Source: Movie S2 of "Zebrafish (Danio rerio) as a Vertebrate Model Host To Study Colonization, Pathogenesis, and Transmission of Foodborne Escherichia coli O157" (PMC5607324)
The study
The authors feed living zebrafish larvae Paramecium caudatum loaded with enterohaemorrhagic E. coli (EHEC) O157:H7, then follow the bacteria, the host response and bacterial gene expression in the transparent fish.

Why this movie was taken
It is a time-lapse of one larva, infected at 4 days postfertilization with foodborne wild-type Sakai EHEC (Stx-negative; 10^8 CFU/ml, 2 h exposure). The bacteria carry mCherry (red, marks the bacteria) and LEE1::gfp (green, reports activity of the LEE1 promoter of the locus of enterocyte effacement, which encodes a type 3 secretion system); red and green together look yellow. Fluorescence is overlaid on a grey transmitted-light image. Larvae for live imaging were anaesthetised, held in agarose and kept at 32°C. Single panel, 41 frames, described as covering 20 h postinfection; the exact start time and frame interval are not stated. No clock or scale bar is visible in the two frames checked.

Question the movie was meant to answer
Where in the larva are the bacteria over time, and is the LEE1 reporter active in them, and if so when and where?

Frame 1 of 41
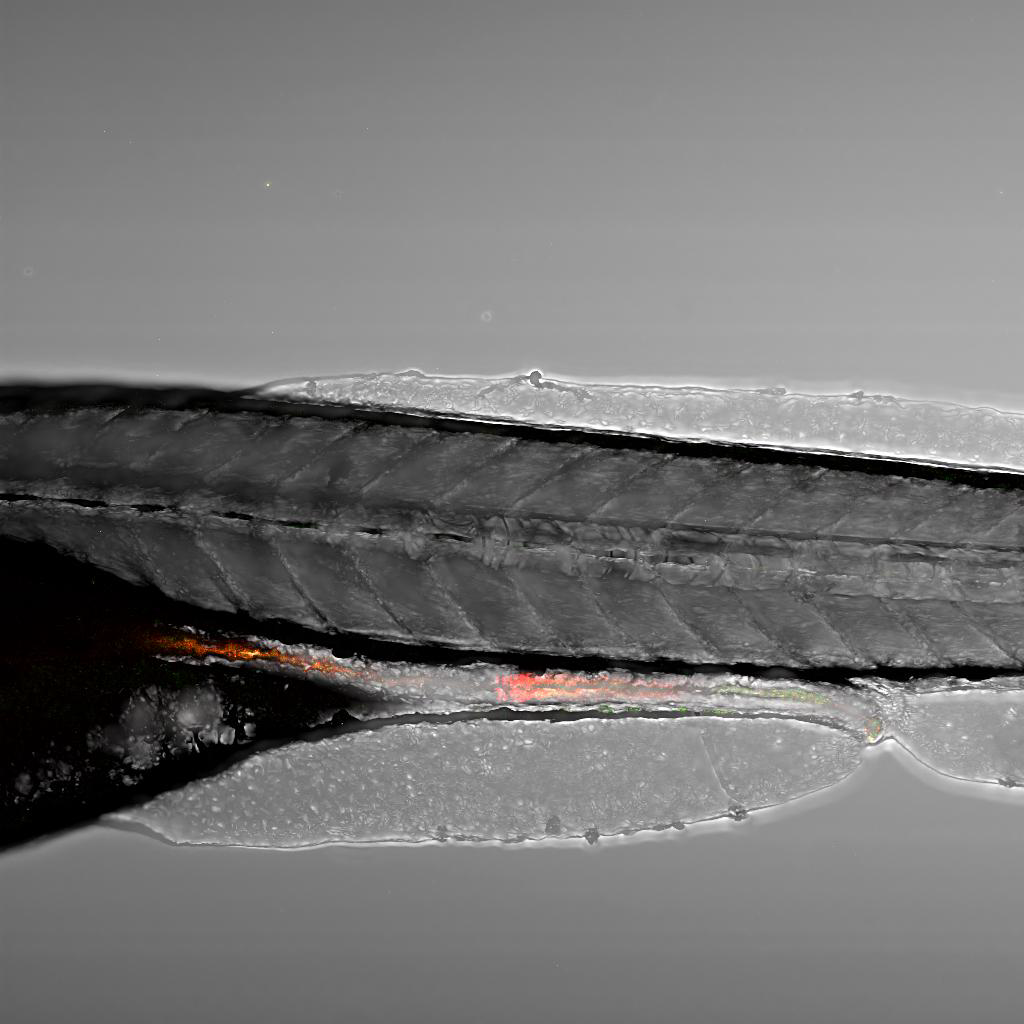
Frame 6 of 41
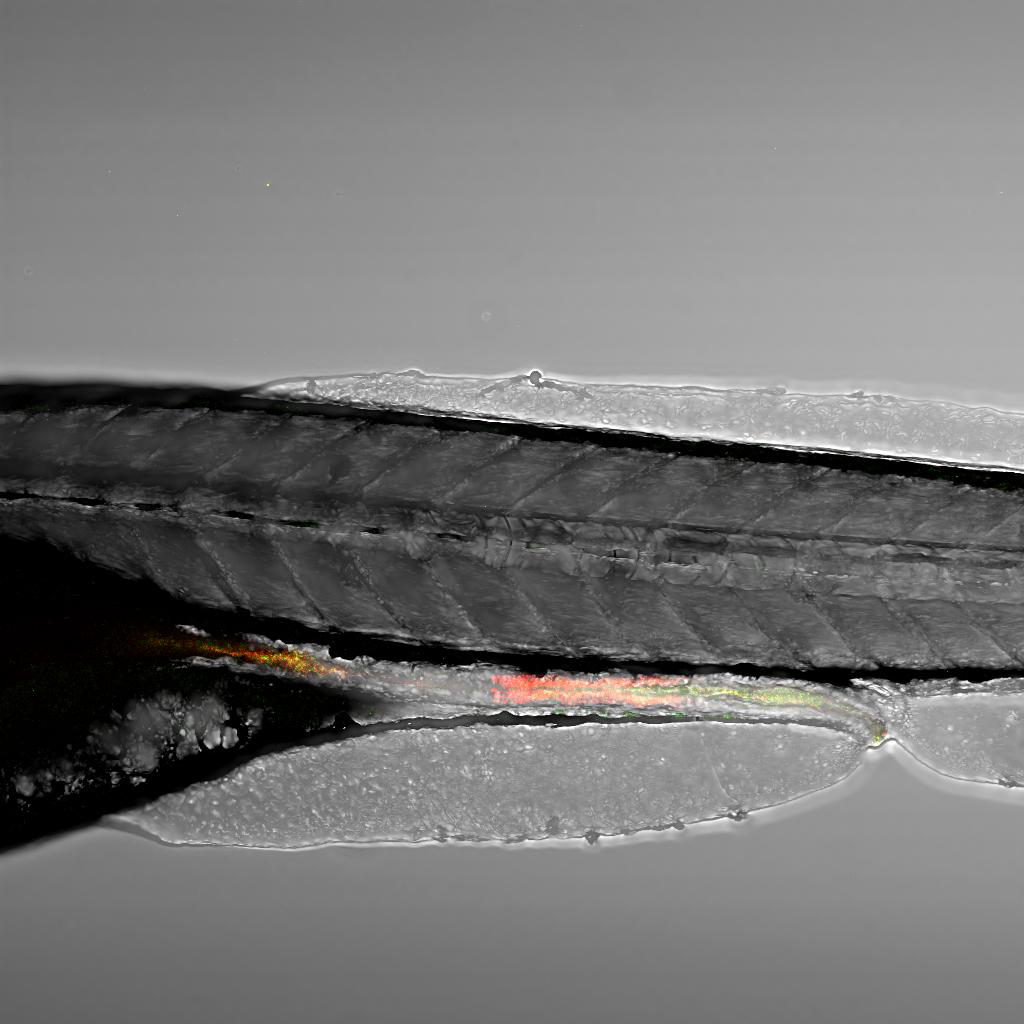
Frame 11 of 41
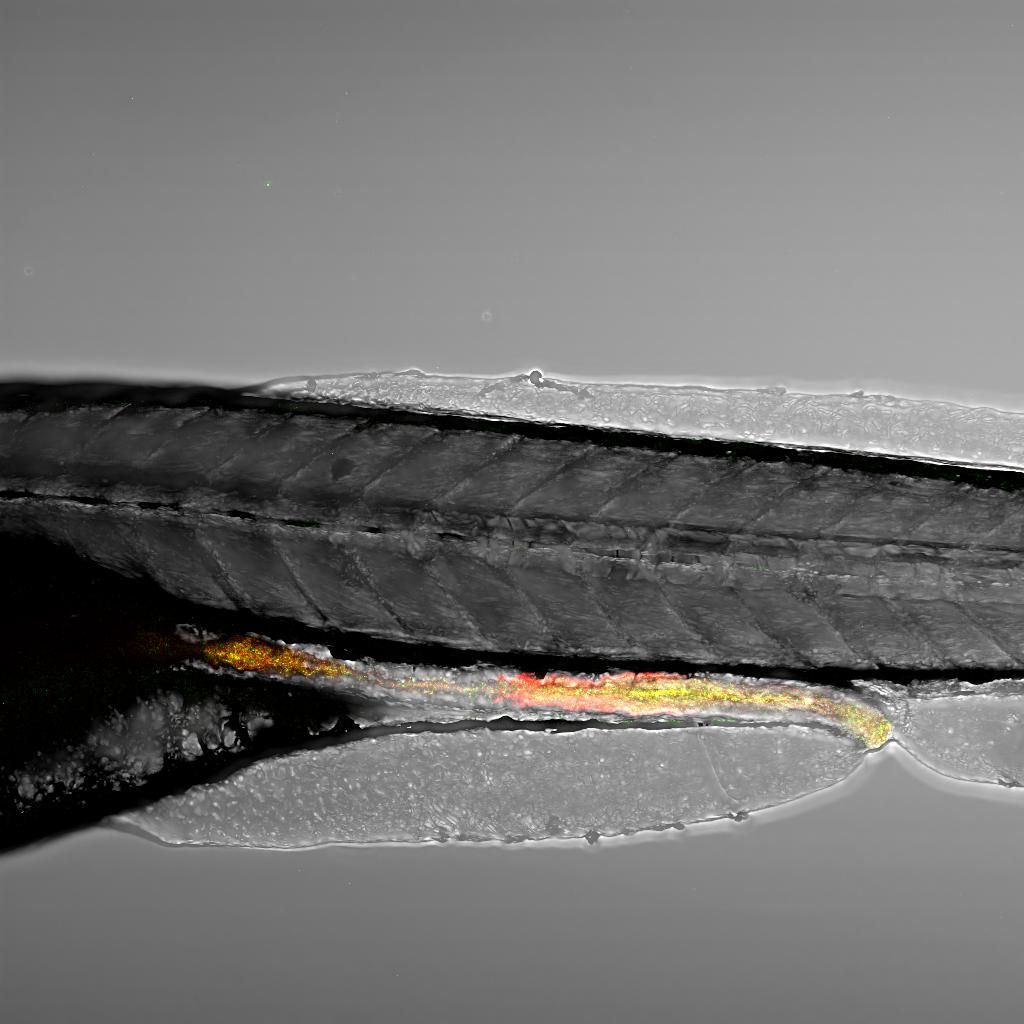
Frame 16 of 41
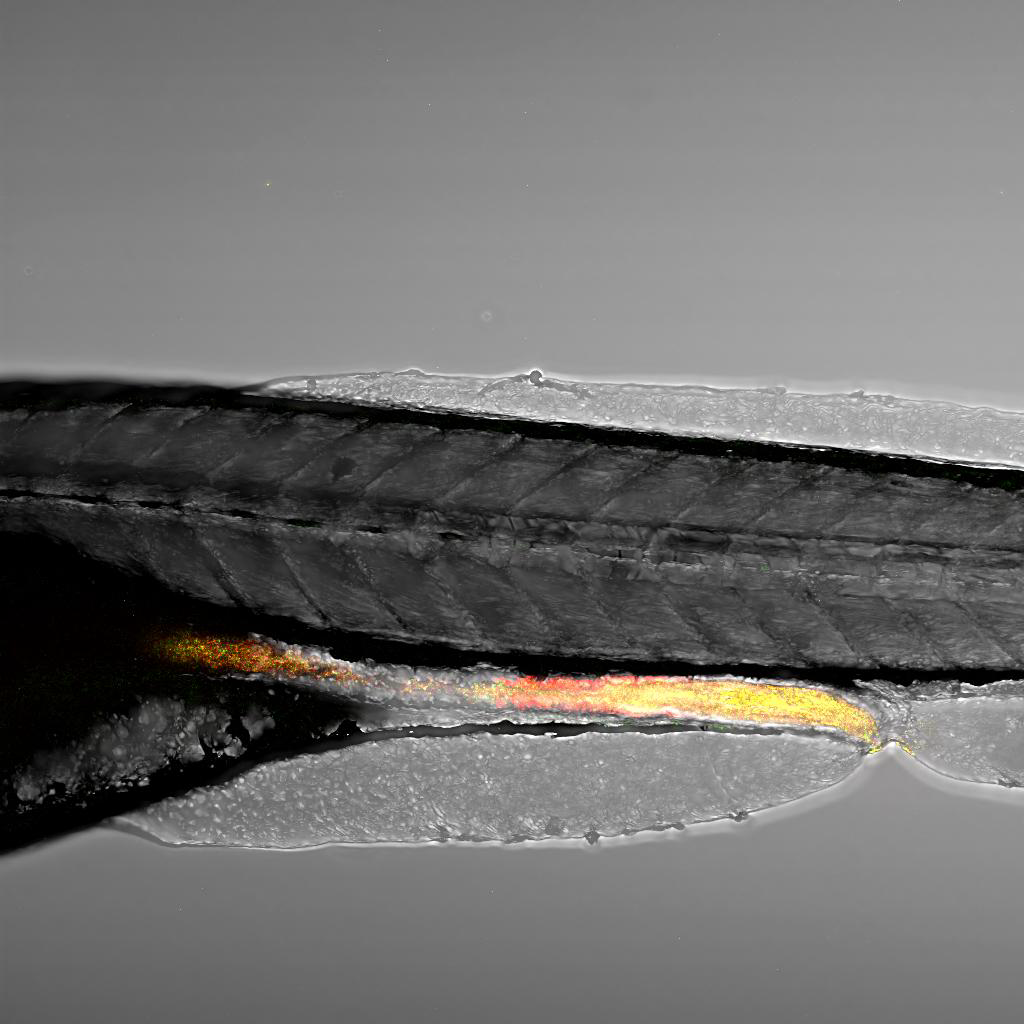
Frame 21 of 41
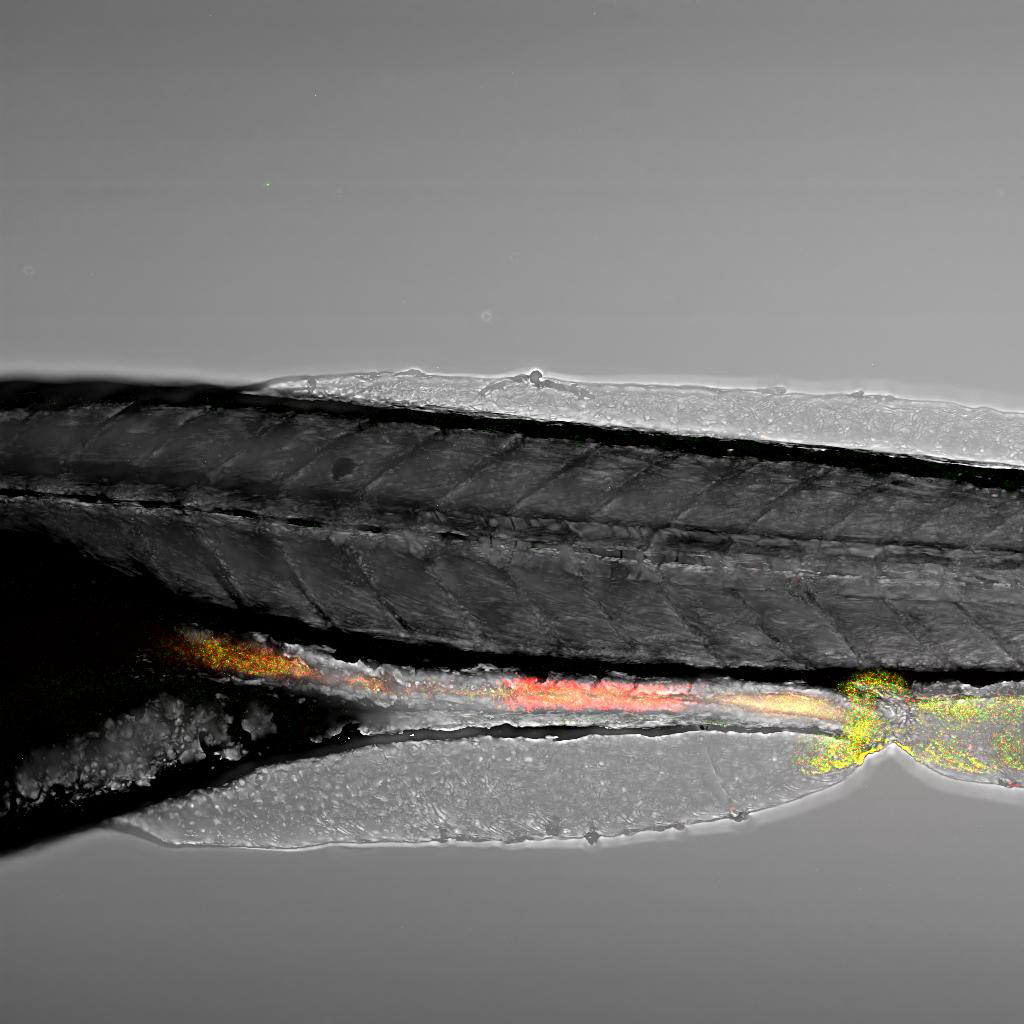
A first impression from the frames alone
A bounded gut-wall zone keeps mCherry through every purge. Seen: the segment keeps a sharp front border, and in the emptied frames 17, 20 and 23 it also has a fairly definite rear end, while double-positive contents pass through and leave. When the lumen opens, mCherry forms two bands filling most of the epithelial thickness. Known: lysosome-rich enterocytes occupy a defined posterior mid-intestinal zone and absorb luminal protein. Inference: enterocytes may be absorbing bacterial mCherry, with GFP dimmed by acid, so part of the apparently LEE1-low 'colonised' signal would be host uptake and not live bacteria. Adherent LEE1-low bacteria remain possible.

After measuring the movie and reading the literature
Gut wall segment keeps bacterial red after flushing
In one zebrafish larva fed red-and-green E. coli, a bounded stretch of the gut lining stays red while the gut contents come and go; this looks like gut cells absorbing the bacteria's red protein, but that cause was not tested.

The decisive tests of protein uptake (a lysosome marker, killed bacteria, uptake-deficient larvae) are absent and cannot be run on this movie. What follows separates what is seen from what is inferred, in one larva.

Seen: the larva was fed paramecia carrying E. coli O157 that make red mCherry, plus green GFP when LEE1 is active. A stretch of posterior mid-intestine stays red throughout. Its front border is found in 41 of 41 frames, drifting about 17 px. In 14 of 14 late frames with the gut behind nearly empty, the segment keeps its red level (42-49) and rear edge. Segment green follows passing contents; the red-only excess does not. Frame 20, called emptied by the first reader, is not.

When the lumen opens, red forms two bands through most of the wall. In two measured frames, red exceeds the lumen in 4 of 4 wall bands, but green is lower in only 3 of 4: the ventral wall at frame 41 is greener than the lumen. A fine-pattern test of fixity split 3 to 3 and supports nothing.

Inferred: lysosome-rich enterocytes absorb bacterial mCherry. They take up purified mCherry within minutes, peaking in the anterior cells. In the source paper, 4 of 4 promoterless-GFP panels show the red bar with little or no green, so it does not need LEE1 activity. The bar is visible at 12 hours in Fig 3A, though counts in other fish fall by 3 hours.

Several facts pull the other way. The bars of low-burden mutants are thinner or dimmer, and the Fig 7D recipient shows no clear bar. Green is visible in the bar of Fig 4A. Red falls only about 5% over frames 31-41, though these cells degrade protein; that needs resupply, resistance or clipping. Whole bacteria inside the epithelium, as reported for AIEC, cannot be excluded, nor can attached LEE1-low bacteria. Acid dimming of GFP is untested.

The source paper reports sharp boundaries to the infection site and treats the red as colonisation; uptake did not appear in the passages read. The nearest paper I opened, PMC13228016, fed mCherry2 E. coli with ciliates, saw sustained signal in the same region and noted that these cells absorb mCherry. So this is a new case of a known kind. What remains is a caution: the red bar may be a poor measure of living EHEC, and its green-to-red ratio a poor measure of LEE1 activity, until an uptake control is done.

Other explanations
1. Living EHEC attached to the wall with low LEE1 activity (the authors treat the bar as colonisation): about 18%. For: thinner or dimmer bars in low-burden mutants; punctate red along the wall in Fig 2Diii; neutrophils near the focus; a signal lasting to the end. Against: red fills the wall thickness instead of lining the lumen, and the segment does not spread over 41 frames.
2. Whole bacteria inside enterocytes, alive or dead: about 14%. For: AIEC given by the same paramecium route is reported within the larval epithelium; killed Yersinia antigen is found in mid-intestinal enterocytes. Against: no resolved rods, but the resolution cannot exclude them. This is also host uptake or invasion, and would keep the observation unchanged.
3. Autofluorescence: about 2%. Against: bar not visible at 2 and 8 h in Fig 8C; it brightens during the movie. No uninfected larva was available at these settings.
4. Display or bleed-through: about 1%. Against: segment red does not follow green. Clipping affects amounts.

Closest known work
Nearest: PMC13228016 (opened). Larvae fed ciliates and mCherry2 E. coli keep fluorescence in the LRE region; the authors note mCherry can be absorbed by LREs. Same: host, bacterial species, ciliate food, region, suggested cause. Differs: not EHEC, no LEE reporter; it cites the source paper but the passages read do not reinterpret its bar. Left as new: a frame-by-frame account of retention through emptying in one EHEC larva, red decoupled from green, and the caution for reading LEE1 there.
PMC11906160 (opened): purified mCherry enters LREs; differs in using gavaged protein.
PMC4942034 (opened): killed GFP-Yersinia antigen in mid-intestinal enterocytes of 20-day larvae at 24 h; differs in stained sections.
PMC10732064 (opened): red AIEC within larval epithelium, read as invasion.
PMC6783362 (Park 2019): could not be opened; known only through papers citing it.

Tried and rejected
The first kymograph used rows below the gut and was redone. Fine-pattern correlation between emptied frames: in red the segment beat the gut behind in 3 of 6 frame pairs (0.66-0.70 against 0.19-0.45; all within 17-23) and lost in 3 of 6 (0.38-0.67 against 0.65-0.72; all later). The rear window includes static material at the vent, so the test is uninformative, and it does not support the claim. Decay rate not measurable: clipping, unknown frame times. Wall-against-lumen was measured in only two frames. Seven literature searches found no reinterpretation of EHEC foci; Phollow and rotifer papers gave nothing on uptake.

